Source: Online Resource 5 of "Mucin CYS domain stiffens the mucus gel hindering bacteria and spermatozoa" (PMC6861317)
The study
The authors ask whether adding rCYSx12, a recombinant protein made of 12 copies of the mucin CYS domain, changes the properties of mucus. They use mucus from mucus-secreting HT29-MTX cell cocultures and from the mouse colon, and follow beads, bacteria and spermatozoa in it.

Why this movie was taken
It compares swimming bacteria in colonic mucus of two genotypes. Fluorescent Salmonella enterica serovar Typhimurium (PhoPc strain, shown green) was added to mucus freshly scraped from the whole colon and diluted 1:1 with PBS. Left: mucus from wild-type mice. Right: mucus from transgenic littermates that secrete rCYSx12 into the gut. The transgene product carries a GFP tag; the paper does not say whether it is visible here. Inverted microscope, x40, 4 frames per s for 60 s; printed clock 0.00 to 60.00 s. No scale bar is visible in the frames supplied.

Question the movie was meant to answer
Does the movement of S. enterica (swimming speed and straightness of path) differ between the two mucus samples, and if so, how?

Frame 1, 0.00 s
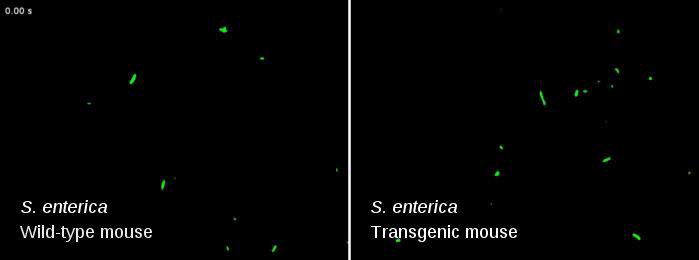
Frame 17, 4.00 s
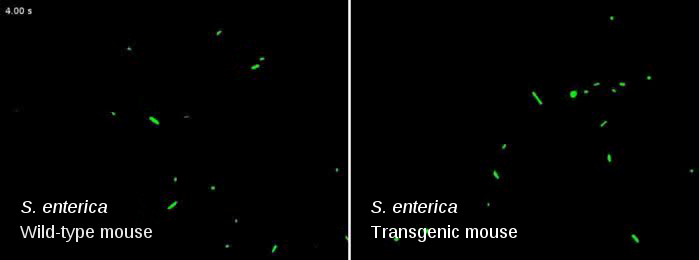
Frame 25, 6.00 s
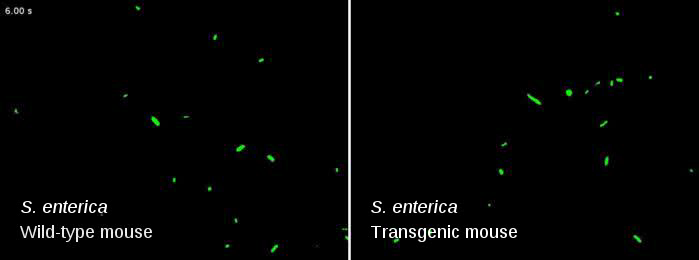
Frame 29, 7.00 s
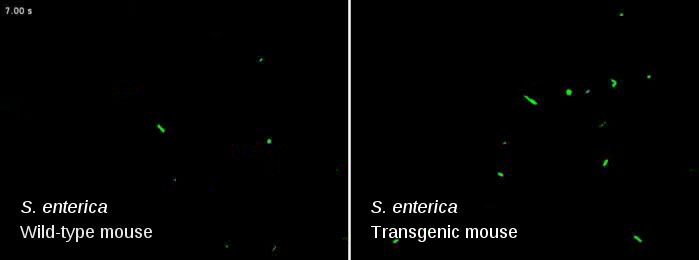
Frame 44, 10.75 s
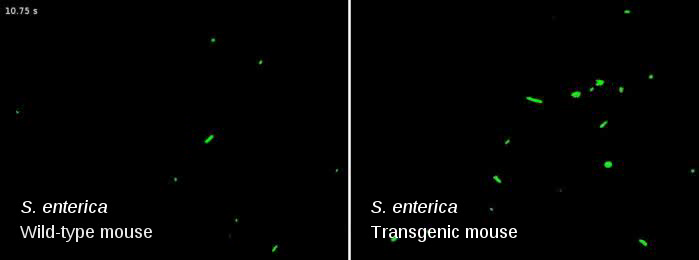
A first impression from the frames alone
Bacteria in rCYSx12 mucus turn and jitter freely but hardly travel, while held wild-type cells are more firmly fixed. Seen: short rods in transgenic mucus swing through tens of degrees to about a right angle and back while their centres shift about a length. Several wild-type non-runners, such as the one near the edge shared with the transgenic panel, stay in the same place all minute. Inference: a uniformly tighter mesh should restrict turning of a rod as much as travel, and should hold non-swimmers more firmly. The pattern instead suggests fluid pockets bounded by denser mucin, weakened adhesion of cells to mucin, or cells with poor thrust. It also sits oddly with the much lower bead mobility in the study's transgenic bead movie, so the probe and the length scale may matter.

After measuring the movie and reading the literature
Slow Salmonella in modified mucus wander, not caged
In the one field filmed, five of the ten longest-followed Salmonella in rCYSx12 mucus turn and wander several body lengths like free or very weakly swimming rods, not caged ones; one other cell is held, and whether wild-type cells are really more fixed is not settled.

What could not be tested comes first: there are no inert or paralysed rods, no depth data, no mucin label, no scale bar and no second Salmonella field. Cause is therefore open, and the wild-type comparison rests on one field each.

The first reader saw rods in rCYSx12 mucus that turn but hardly travel, and wild-type cells that stay put. Of ten long transgenic tracks, five short rods (R5, R9, R12, R24, R46) do turn widely, but they also wander 3.8-6.3 apparent body lengths in the minute. Their mean squared displacements nearly overlap, grow about linearly and do not level off by 16 s. The ratio of translation to rotation, which needs no pixel size, is 0.32-1.01; tethered rods simulated through the same detector give 0.06-0.14. These five are not caged on the scale seen.

Other cells differ. R2 is held. R6, a long rod, moves 1.3 lengths. R10 turns fast but has a ratio of 0.15 (0.18-0.30 in segments), closest to the reader's description. The ratio is also noisy on real cells, as the P. aeruginosa movie shows, so the plateau-free displacement is the stronger evidence.

Are the five rods passive? Not proven. Four of five ratios and most anisotropies lie above simulated passive rods, and weak propulsion of 1.5-3 px/s fits as well or better. Yet published passive S. Typhimurium in buffer shows twofold anisotropy and diffusion in the range inferred here. Passive motion and poor thrust remain about equally likely. Poor thrust was one of the reader's own options; walled pockets and lost adhesion have little support.

Wild-type non-runners are slower among long tracks (median 0.31 against 1.70 px2/s, 8 and 7 cells, p = 0.054). With shorter tracks included, slow ones are 7 of 13 in wild type and 8 of 24 in transgenic. Many wild-type cells are small and dim, and contact with glass cannot be excluded. Fig 3d shows nearly coincident low-speed modes. I would not generalise this difference.

The paper reports lower speed and straightness and calls bacteria trapped, with no bacterial rotation, displacement curve or passive fraction. A passive cell still scores a non-zero 'swimming speed' by its measure; that this forms the low mode of Fig 3d is inference.

The nearest opened paper describes the same free motion in buffer; stuck-but-rotating cells are known for H. pylori. What is left is a caution about one field: some slow cells counted as hindered are free but hardly swimming.

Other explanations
1. Fluid pockets walled by denser mucin (about 0.15). For: the paper's 1 um beads diffuse at 0.073 um2/s in Tg mucus, slower than these rods at either inferred scale. Against: no plateau to 16 s; a pocket would have to exceed about 25-30 px.
2. Cells with poor thrust: the reader's third option. About 0.45, given under best explanation; supported but not proven by a check.
3. Caged or tethered rods that still rotate: <0.05 for the five rods; not excluded for R10 (ratio 0.15-0.30 with fast turning, possibly active wriggling of a partly held cell).
4. WT held cells stuck to glass, out of focus or different objects (about 0.5). For: most are small and dim (length 3.5-4.8 px). Against: L7 is a bright in-plane rod with D 0.22; no depth data.
5. Weaker adhesion to mucin in Tg (about 0.08). For: median D difference. Against: p = 0.054; 8 of 24 Tg tracks also slow; low-speed modes of the genotypes nearly coincide in Fig 3d.
6. Drift or repeated frames: rejected.

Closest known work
PMC13693235 (opened), nearest: S. Typhimurium in buffer, passive cells with linear MSD, D perpendicular 0.32 and parallel 0.64 um2/s, mixed with active cells. Same behaviour; differs: no mucus, no rCYSx12. Left as new: only that five rods in one field of rCYSx12 mucus behave this way although the paper calls such cells trapped.
PMC10673263 (opened): H. pylori rotate while stuck in acid mucin gel, or sit in liquid pores with hindered diffusion. This is the state the reader proposed; not seen in the five rods, possible in R10.
PMC4431476 (passages read): same mouse, lower 1 um bead penetration; no bacterial tracking found.
PMC4173784 (abstract only): coexisting motile and non-motile S. enterica.
PMC6502825 (abstract only): E. coli trapped transiently in pores; swimmers, unlike here.

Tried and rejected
Shared drift and repeated frames. Rotation-travel decoupling: rejected for five rods, not for R10. My first report's claim that most Tg rods are purely passive: weakened by the propulsion simulation and the track census in a check, and narrowed. First simulation unusable for rotation (blurred rods below the elongation cut). Ratio test on P. aeruginosa: too noisy to classify single cells. Directed-window census (36 of 662 WT, 24 of 828 Tg) not relied on because fast swimmers are broken up by the linker. Constitutive PhoP lowering motility: two searches gave no direct support, not used.

